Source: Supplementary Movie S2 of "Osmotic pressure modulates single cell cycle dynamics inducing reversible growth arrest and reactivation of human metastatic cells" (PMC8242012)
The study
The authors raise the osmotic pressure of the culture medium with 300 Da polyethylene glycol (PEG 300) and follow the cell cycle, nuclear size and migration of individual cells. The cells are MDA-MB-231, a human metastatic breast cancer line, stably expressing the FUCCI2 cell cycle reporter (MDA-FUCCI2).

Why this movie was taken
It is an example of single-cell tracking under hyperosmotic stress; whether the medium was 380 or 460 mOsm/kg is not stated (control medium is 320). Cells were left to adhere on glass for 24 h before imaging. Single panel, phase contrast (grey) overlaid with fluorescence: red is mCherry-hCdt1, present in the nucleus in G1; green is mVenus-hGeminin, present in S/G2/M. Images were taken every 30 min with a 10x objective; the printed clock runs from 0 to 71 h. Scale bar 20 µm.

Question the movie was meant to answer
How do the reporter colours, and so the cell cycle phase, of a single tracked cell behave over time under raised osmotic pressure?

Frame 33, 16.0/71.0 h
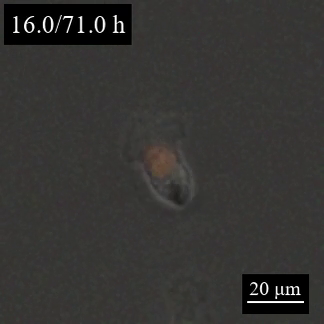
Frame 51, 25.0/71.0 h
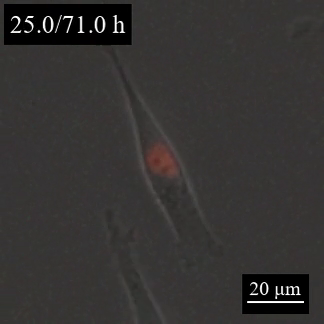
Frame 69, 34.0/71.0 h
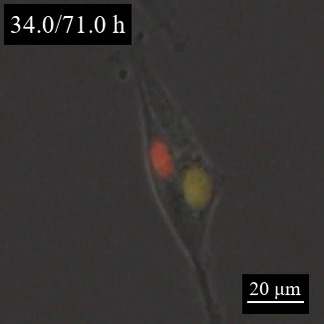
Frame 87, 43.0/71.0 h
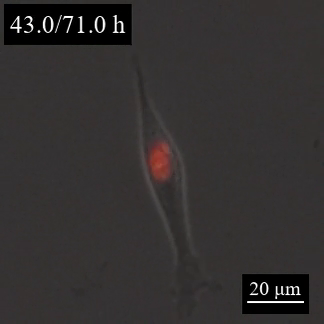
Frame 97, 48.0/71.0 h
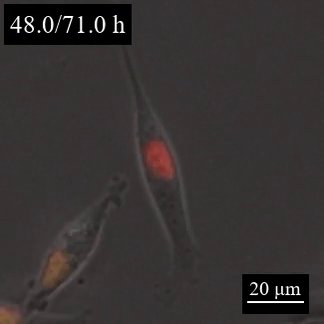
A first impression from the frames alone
The organelle side of the nucleus seems to ignore front switching and to flip only around whole-cell compactions. In the frames, dark granular cytoplasm lies mainly below the nucleus in sampled frames from about 12 h to about 62.5 h, including 44.5 h, when the upper end forms the lamella. At 10 h it lay on the upper side, and by 64.5-66.5 h granules lie above the nucleus again. The changes straddle the compactions at 10.5-11.5 h and at 63.5 h; the second is followed by the cell's longest forward excursion. Inference: the mass may contain Golgi, centrosome and vesicles, so the cell could carry a slow internal compass that Rac-driven ends cannot reset but rounding can. This would explain why end switching rarely becomes real migration.

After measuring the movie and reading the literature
Cell's bulky side stays put, flips twice
In one cancer cell under osmotic stress the bulkier cytoplasm stayed on one side of the nucleus for about two days and changed sides twice near brief contractions, but four other contractions changed nothing and the dark look is partly lighting, so an internal compass is not shown.

Three tests that the compass needs are missing or negative. No organelle is labelled. No second cell could be scored in the four other movies. And none of four isolated compactions between 15 and 33 h (0 of 4) changed the side.

What is seen, in one cell: the body is wider above the nucleus at 8-11.5 h (0 of 8 frames wider below), wider below from 12 to 63 h (94% of 64 clean frames), and wider above at 64-67.5 h. Smoothed changes fall at 12 and 64.5 h. Granularity follows the same three states more weakly (25%, 81%, 12% positive) but also reverses at 19.5-21.5 and 46.5-50.5 h, and an independent spot count did not reproduce it.

Darkness is a poor marker here. The lower half is darker in 17 of 17 compact frames of the tracked cell, including those before the first flip, and in 10 of 11 measurements of rounded neighbours. One neighbour and the early clusters did not fit, and a central dark band did fade after 63.5 h. Uneven lighting explains much of the dark patch in compact frames; a well meniscus is a plausible, untested cause.

Does the side ignore the front? In eight upper-fan frames, about five episodes scored by eye, granularity stayed below in seven, while width was positive in four. These fans last 0.5-2 h. In RPE1 cells an imposed protrusion needs about 3 h to turn the nucleus-Golgi axis (PMC8963884), so such persistence would be ordinary, if the granules mark that axis at all.

Does rounding reset it? The first flip lies where 62% of times are within an hour of a compaction, so its timing says nothing. The second coincides with the only compaction in 37-67 h (10% by chance). There the upper process shortens, bulk collects above the nucleus, and a lower lamella opens. I read this as one reversal by retraction (about 65%); the cause is inferred. Granules lay ahead of the lamella side at 13 h and behind it at 65-66 h, so no fixed relation to direction appears.

The source paper's text, all six main figures and supplement text do not report organelle side. An internal nucleus-Golgi compass and its stability are known from labelled cells. What would be new, a reset by compaction, rests on one well-resolved flip and has four counterexamples.

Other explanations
(a) Phase shading, plausibly from the 96-well meniscus (cause untested). FOR: 17 of 17 compact frames of the tracked cell and 10 of 11 neighbour measurements are dark below. AGAINST: the exception in frame 102 and the early clusters; it cannot flip the width, and the central dark band did fade after 63.5 h. About 85% as the cause of much of the dark lower patch in compact frames; not the whole finding.
(b) Compass reset by rounding. FOR: the state outlasts about 5 upper-fan episodes and the second flip falls at the only compaction in 37-67 h (10% by chance). AGAINST: 0 of 4 isolated compactions at 15-33 h reset it; the first flip's timing is uninformative (62%); 2 flips, 1 cell, no label; granules were ahead at 13 h and behind at 65-66 h. About 4%.
(c) A stable nucleus-organelle axis that is slow to follow the front, with no role for rounding. FOR: 7 of 8 frames; in RPE1 cells the Golgi axis takes about 3 h to follow an imposed front, longer than these 0.5-2 h fans. AGAINST: no organelle label, spot count negative. About 25%, can coexist with the best explanation.
(d) Neighbour contact. FOR: contacts near 11-12 h. AGAINST: contacts at 28-36 h flip nothing; none seen at 63.5 h. About 10% for the first flip only.

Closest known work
Nearest: PMC8963884 (opened, passages read). RPE1 cells with labelled nucleus and Golgi; the paper itself calls the nucleus-Golgi axis an 'internal compass', finds it aligned with migration (17 cells), and shows that a local Cdc42-driven protrusion reorients it in about 3 h. Same: a slow internal axis relative to protrusions. Differs: labelled, no osmotic stress; protrusions do reset the axis, against the first reader's claim that front activity cannot. 
PMC7500656 (opened, passages read): MCF10A cells on lines; cites its group's earlier finding that stability of Golgi position, not ahead or behind, goes with better fibrillar migration. 
PMC9179490 (opened, passages read): Dictyostelium centrosome moves between front and rear of the nucleus at turns. 
PMC6373915: search result only, not opened. 
Left as new: only the unproven idea that compaction resets the axis in an osmotically arrested cell; the searches returned no paper on it.

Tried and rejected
Mask-based width and texture leaked into neighbours and was replaced by ridge tracing. Dark-spot counting gave no consistent lower excess and was kept as evidence against. The first neighbour dipoles in frames 137-139 were contaminated, because the green ball merged with the tracked nucleus; repeated with separate circles. Cell displacement could not be recovered from the centred crop. Granule scoring in S3 and S5 failed at their resolution. A search for work on the centrosome defining the cell rear did not return the expected paper.

